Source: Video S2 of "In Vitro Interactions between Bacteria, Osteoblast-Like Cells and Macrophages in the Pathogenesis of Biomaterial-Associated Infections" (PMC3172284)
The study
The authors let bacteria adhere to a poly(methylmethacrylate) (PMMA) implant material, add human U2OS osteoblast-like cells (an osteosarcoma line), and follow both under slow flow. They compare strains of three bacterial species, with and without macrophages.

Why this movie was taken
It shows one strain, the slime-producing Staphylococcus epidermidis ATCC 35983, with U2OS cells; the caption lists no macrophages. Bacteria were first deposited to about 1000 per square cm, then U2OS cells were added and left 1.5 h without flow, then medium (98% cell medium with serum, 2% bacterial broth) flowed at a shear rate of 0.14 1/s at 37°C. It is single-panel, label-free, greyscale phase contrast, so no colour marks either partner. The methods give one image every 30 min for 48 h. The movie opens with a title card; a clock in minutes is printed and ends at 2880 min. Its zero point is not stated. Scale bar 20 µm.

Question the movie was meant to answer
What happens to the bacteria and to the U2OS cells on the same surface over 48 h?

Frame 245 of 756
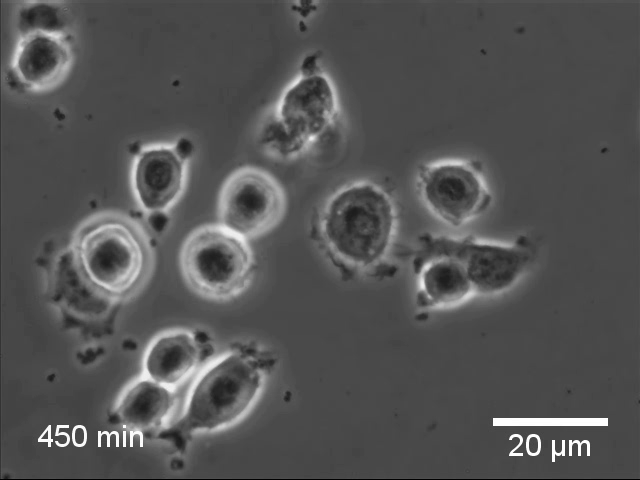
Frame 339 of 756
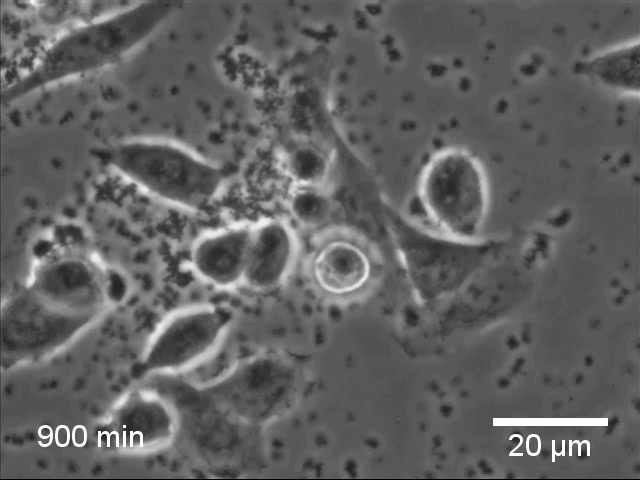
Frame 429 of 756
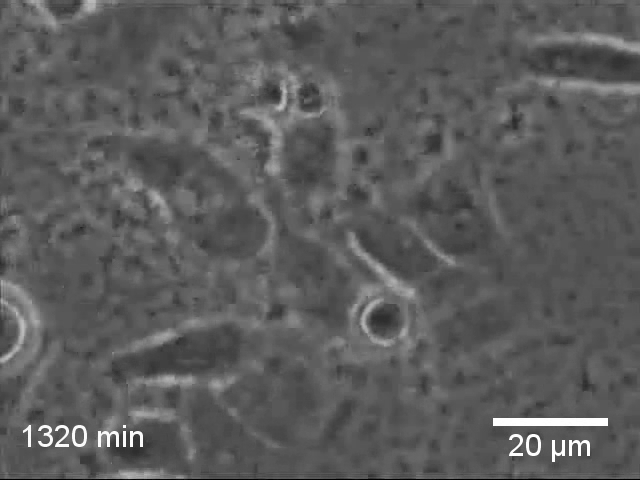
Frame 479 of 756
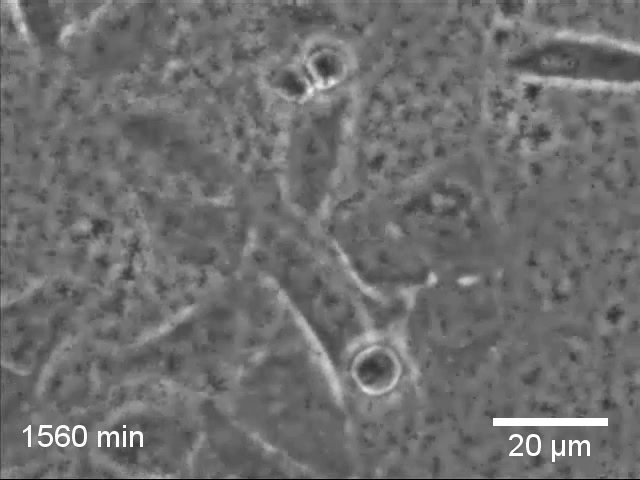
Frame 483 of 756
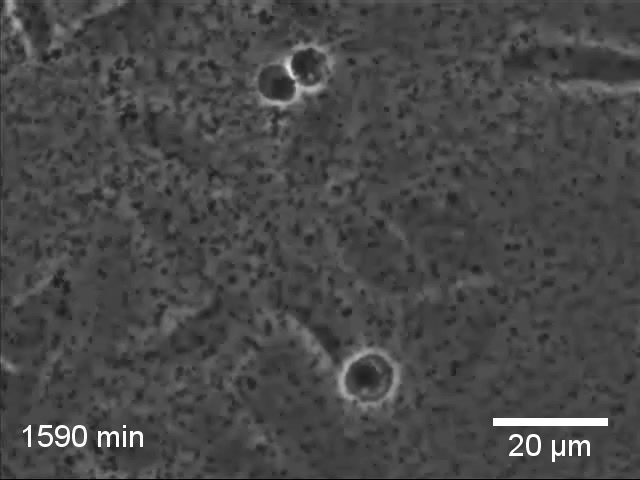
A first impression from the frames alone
The bacterial bloom is a local patch centred on the disintegrating upper clump, with a sharp edge at a row of U2OS cells. Seen: at 720 min cocci are scattered. By 810 min a dense patch of cocci and small clusters fills the space around the upper clump, which is itself replaced by dark granules among bacteria. Plastic just below the central rounded cells stays nearly clear. At 900 min the upper left is still far denser than the lower right. The notes treat the surge as growth plus supply by flow and describe the clump's death as merely preceding it. The shared place and time suggest other possibilities: bacteria multiplied in or on the dying cell and spilled out, its debris or DNA fed or trapped cocci, or the cells formed a flow shadow. Inference: these cannot be separated here, and the flow direction is not given.

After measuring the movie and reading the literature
Bacterial patch forms between cells, not around one
In one field, bacteria briefly became much denser in a pocket between human cells than on open plastic, but part of that pocket already held bacteria hours earlier, so the movie does not show that a breaking cell started or fed the bloom; the cause is untested.

The first reader saw bacteria bloom around a disintegrating clump, cut off by a row of U2OS cells. What cannot be tested comes first: there is no label, no death marker and no flow direction, and only one field of this strain. The cause is therefore inferred.

Pictures change about once per 60 clock minutes. The event happened between two pictures, 720 and 780 min; order within that hour is invisible.

Seen: one patch, 1 of 1 field. The gap beside the clump went from 0 to 6, 14 and 18 spots at 660, 720, 780 and 840 min (0 to 161 per 1000 um2), while plastic just below the row, twice the area, had 0-2. Three thresholds agree. By 960 min the contrast is gone at two of the three. The edge lasts a few hours.

It is not centred on the clump. At 780 min the pocket's far left end reads 184, the gap beside the clump 125, the clump's right side 17, and the patch runs past the row on the left. The left end held 3-12 spots at 480-720 min, though the part beside the clump was empty at 660. Whether the clump disintegrated is open: a flat cell body and two round bodies are at or near the site later, and it looked granular long before.

I favour multiplication of cocci already held between cells, with shuffling and some arrival, at about 55%. The pocket rose from 13 to 34 spots in an hour, 1.2-1.5 doublings, and open plastic surged an hour later, 15 to 46, within the general rise at 10-16 h in Figure 4. Against it, pocket counts were 12, 13, 34, 26, 36, 31 over 660-960 min: a single step, with falls at the left end, not steady growth. Arrival or redeposition (32%) explains a step well, and two other clusters rose five- to sixfold in an hour and then thinned. Spots in the pocket kept their places less well than those on open plastic until 720 min.

Release by a breaking cell is unlikely (8%) but not excluded. In the S. aureus movie, one measured area below blebbing cells stayed nearly bare while a colony grew elsewhere; that is another species, and a second strip was ambiguous. Published entry of S. epidermidis into bone cells is low.

Figures 1-5 of the paper show averages and an even 18 h lawn, not this pocket. What is left as new is one transient uneven patch, an ordinary kind of event. Labelled bacteria, a permeability dye and minute-scale imaging with known flow would decide.

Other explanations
1. Arrival and redeposition of bacteria or aggregates, about 32% as main cause. For: clusters at 2 of 2 other places measured (chosen because they stood out) go 8, 6, 38, 13 spots and 3, 7, 37, 9 at 720, 780, 840, 900 min, too fast for growth alone and then lost; pocket counts jump once. Against: pocket partly seeded before; cluster counts depend on focus and halo.

2. Release from, or feeding by, a breaking cell, about 8%. For: the clump's change and the jump share one interval; dark granules lie on it, and at 720 min some spots sit against its left side; it was granular earlier. Against: earlier seeding at the far end, no peak at the clump, little on its right, dense clusters elsewhere, S1 (other species, 1 area). PMC3696042 reports low entry, in other cells and strains.

3. Flow shadow by the row: not testable alone, as direction is unknown; may help hold bacteria. Reckoning: at 0.14 1/s, speed 1 um above the plastic is 0.14 um/s, about 500 um per hour, so loose cocci would leave the 133 um field unless attached or sheltered.

4. Artefact as the whole effect, about 3%: lost halos uncover bacteria near the clump, but areas lie on plastic and three thresholds agree.

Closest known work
PMC3172284 (opened), the nearest: same movie and strain; averaged growth curve, even lawn at 18 h, macrophage burst releasing bacteria. Left over: one short-lived pocket between U2OS cells, not described there. PMC3696042 (opened, passages): S. epidermidis enters and adheres poorly to MG63, with low entry in primary bone cells; no spatial growth. PMC9302970 (opened, passages): S. epidermidis binds surface fibrillated fibronectin through Embp, a possible but untested reason for holding near cells. PMC12844980 (abstract only): S. aureus growth, exodus and regrowth under flow, without host cells. Searches gave no direct match in titles and openings; a limited search.

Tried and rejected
Automatic masks with sectors around the clump: the mask swallowed the dense gap through its halos, so it serves only for open plastic. Flow direction from spot displacement: no consistent shift; small shifts before 720 min look like drift; after 780 min no convincing match. Whole-frame LoG counts: they count cell interiors and halos. S1 area 'near dying cells' at 1290-1470 min (1, 5, 26 spots) was crossed by a cell and is not used.

